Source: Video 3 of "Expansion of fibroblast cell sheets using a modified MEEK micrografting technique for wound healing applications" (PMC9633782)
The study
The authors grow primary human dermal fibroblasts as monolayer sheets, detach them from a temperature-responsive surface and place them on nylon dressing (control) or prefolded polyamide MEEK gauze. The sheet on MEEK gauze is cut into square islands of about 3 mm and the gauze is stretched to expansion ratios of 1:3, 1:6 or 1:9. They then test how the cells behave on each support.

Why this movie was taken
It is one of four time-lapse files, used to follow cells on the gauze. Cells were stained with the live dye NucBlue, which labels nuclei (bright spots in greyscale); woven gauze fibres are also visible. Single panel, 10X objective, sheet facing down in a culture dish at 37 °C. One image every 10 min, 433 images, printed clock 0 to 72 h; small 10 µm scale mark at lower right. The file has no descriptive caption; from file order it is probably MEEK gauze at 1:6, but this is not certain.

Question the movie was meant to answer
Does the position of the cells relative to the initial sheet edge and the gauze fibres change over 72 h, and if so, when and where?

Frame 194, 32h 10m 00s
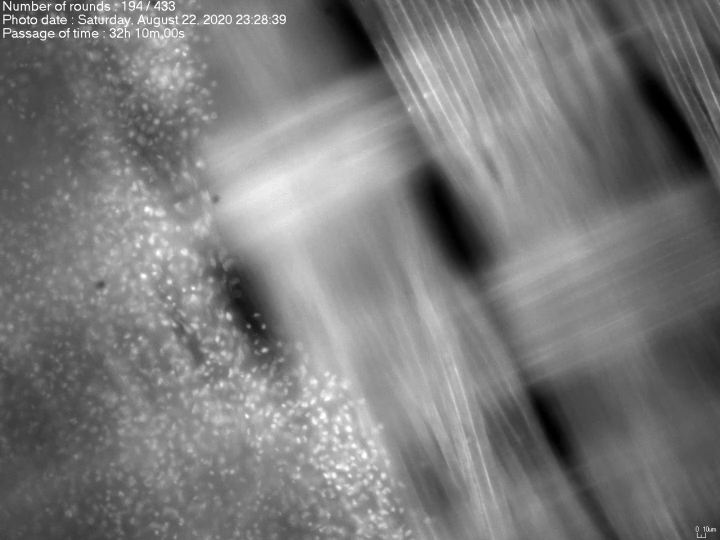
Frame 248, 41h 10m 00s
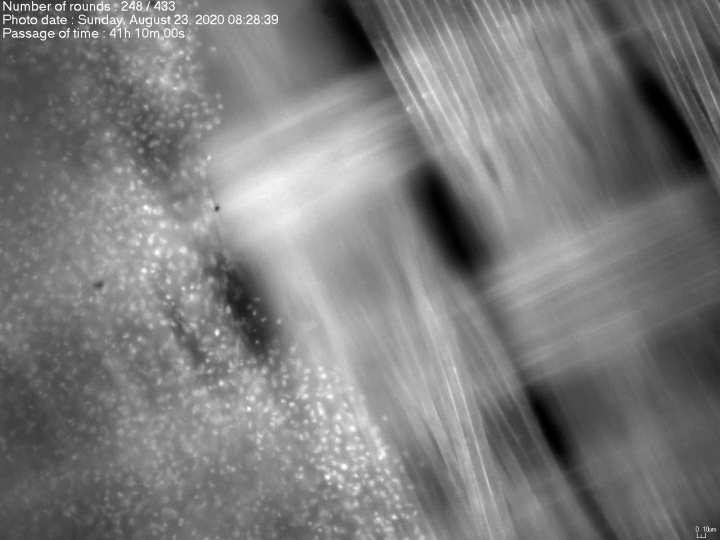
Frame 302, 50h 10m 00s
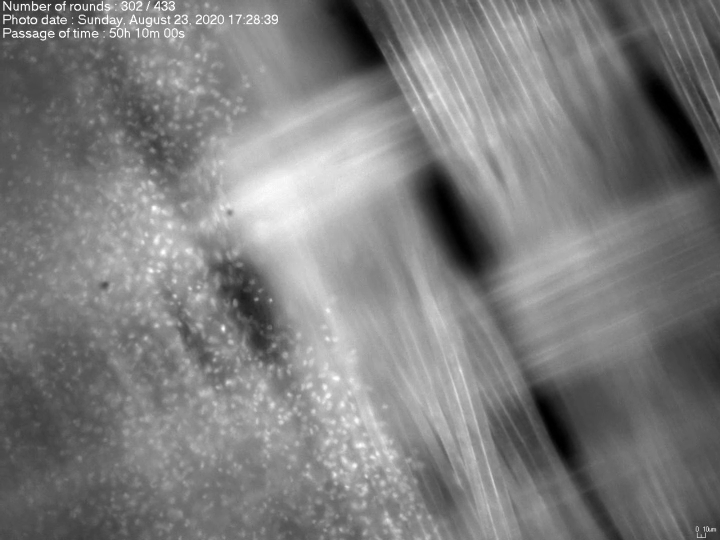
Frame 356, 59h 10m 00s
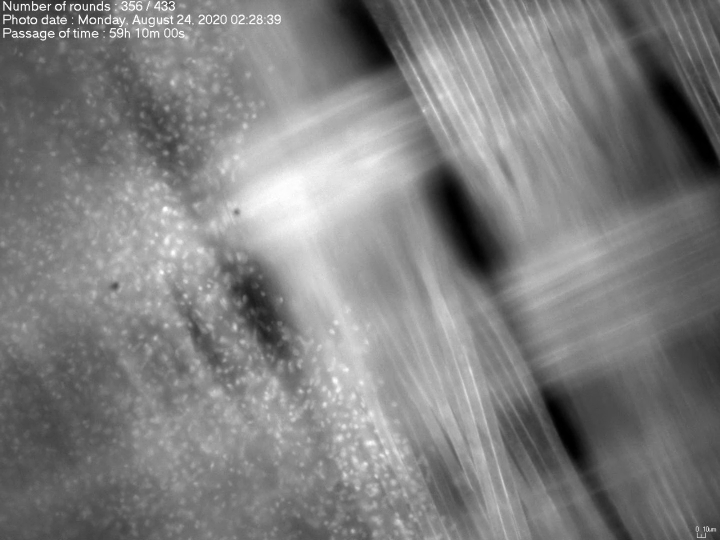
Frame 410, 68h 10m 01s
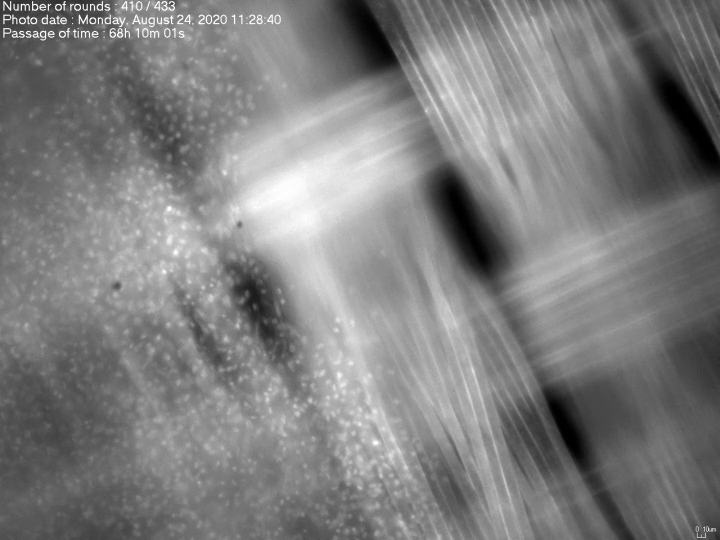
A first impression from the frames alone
A dark particle, still for about 32 h, starts moving back and forth when cells begin to leave, so hidden cells may be pulling on it. Seen in frames: a small dark speck at the yarn corner holds its place from frame 1 to 194. Between frames 198 and 210 it shifts along the border, away from the pore. By frames 222 to 234 it has come back past its starting place, and it then moves outward. The shift is roughly 15 to 20 µm in 2 h and the return somewhat larger (scale inferred from the gauze drift in the notes). The weave beside it does not move in that interval, so the early excursion is not gauze drift. It makes another, smaller excursion after about frame 382. The start matches the first single-cell departures, and few nuclei are resolved beside it. Established knowledge: fibroblasts drag attached particles and matrix by actomyosin traction. Inference: cell bodies that NucBlue does not show have reached this corner and pull on the particle in alternating directions. That would make the particle an accidental traction reporter and date local cell activity before nuclei arrive.

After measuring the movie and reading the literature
Dust speck moves once nearby cells start running
A dark speck at the edge of a skin-cell sheet stayed still for about 32 hours and began to move within 10 minutes of the first fast-moving stained cell detected near it, though its later moves do not reliably follow the cells that pass.

Two tests the claim most needs cannot be run here: nothing shows cell membranes or force, and no other movie has a comparable speck (0 of 3). One test that could be run, whether the speck goes the way passing cells go, came out against a simple answer.

The movement itself is real. One dark speck at the edge of the fibroblast sheet is fixed for 32 h (SD 0.29 px). At frame 197 it shifts 3.7 px toward the open pore, then about 20 um away, then about 28 um back by frame 228. Neither the weave nor a second dark speck inside the sheet follows. After gauze drift ends, it makes another excursion of about 10 px out and back in frames 380-432, again with the second speck still.

The first reader thought cells invisible to the nuclear dye had reached the corner. Stained nuclei were in fact beside the speck from frame 1. What changed is that nuclei began to run along the edge. An automatic census found 19 fast movers passing within 25 px in the whole movie: none before frame 196, the first at 196, one frame before the speck moved. That shared start is the main evidence for a cell-driven cause, but it is a single onset.

Direction is weaker. In leg 1 (195-204) the speck first moves toward the oncoming nucleus, then reverses and goes with it; in leg 2 (222-228) it goes with a departing nucleus and then is left behind. Over all 19 movers, however, it went the same way in 8, the opposite way in 3 and hardly responded in 8, no better than shifted times (0.24). An earlier favourable test on four legs used legs chosen by eye. After frame 200, speck speed does not follow mover signal (-0.01).

Part of the hidden-cell idea therefore stays open. One pull precedes nuclear contact, as for beads carried rearward on fibroblast lamellipodia (PMC5299216), and the late excursion lacks matching nuclear motion. Unstained processes would explain both; this is inference. Loosening of a strand or particle is a lesser rival.

The paper reports the cell behaviour, still for about a day and then moving along fibres, and Fig 5's 1:9 row shows the specks without comment. It also shows that this file is 1:9, not 1:6.

Verdict: real movement of one particle, timed to the start of local cell running; mechanism untested; a small case of a known kind.

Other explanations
1) Unstained processes or cells NucBlue does not show drive it (first reader), as the main cause: 0.2. For: 11 of 19 events with no or opposite response, first 3.7 px pull before the nucleus arrives (1 event), and the 380-432 excursion, when template-tracked adjacent nuclei move <=2 px while the speck moves ~10 px each way. Against: stained nuclei were already at the corner from frame 1 and the onset coincides with a visible nucleus starting to run.
2) Release by chance or free drift, convection, or a loose tethered strand: 0.08. A dark line lies along the border. Against: held for 32 h, onset within one frame of the first fast mover; but this is a single onset.
3) Gauze, stage or focus artefact: 0.02. Weave and B do not follow; the ~1.3 px stage toggle settles at ~203, near the onset, but is far too small. Speck contrast does rise (40 to 69), so some depth change is likely.
4) Two different particles: 0.01.
The speck could itself be a dead cell or phagocytosed material (about 0.1, compatible with any cell-driven reading); the movie cannot tell.

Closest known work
PMC5299216 (passages opened), nearest: a bead on the lamellipodium edge of Swiss 3T3 fibroblasts is carried rearward at ~47 nm/s. Same: a particle moves toward the nucleus before the nucleus arrives (1 event here). Differs: coated bead placed by trap, single cells, inhibitors tested.
PMC5691206 (passages opened): cells at the front of a spreading sheet take up microparticles; those above ~5 um are not internalised. Differs: uptake, no to-and-fro movement.
PMC3382645 (passages opened): smooth muscle cells haul collagen matrix toward themselves. Differs: gel, distances to 300 um.
PMC5809563 (passages opened): glioblastoma cells reverse on suspended fibres. Differs: cell type, no particle.
PMC4361054 (search result only): fibroblasts on fibres.
Left as new: only one incidental particle on a woven dressing, with its start timed to local cell movement.

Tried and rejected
Claim that the speck follows passing nuclei: rejected as a general rule after the census (8 same, 3 opposite, 8 no response of 19; null 0.24). Four-leg test: favourable but hand-picked, one leg with a probable identity swap. Optical flow: 0.69 with nearest sheet ring in 196-285, but 0.3-0.7 before onset too, and flow leaks from the moving speck; not used. Whole-movie Spearman 0.57 mainly reflects the shared onset. Late kymograph bands that seem to dip with the speck were not confirmed by template tracking (<=2 px). Weave phase correlation underestimates motion in blurred yarn, so B served as second reference. Dark-line contrast was not tied to onset. Census limits: it excludes objects within 5 px of the speck and slow movers, and one cell may count twice.

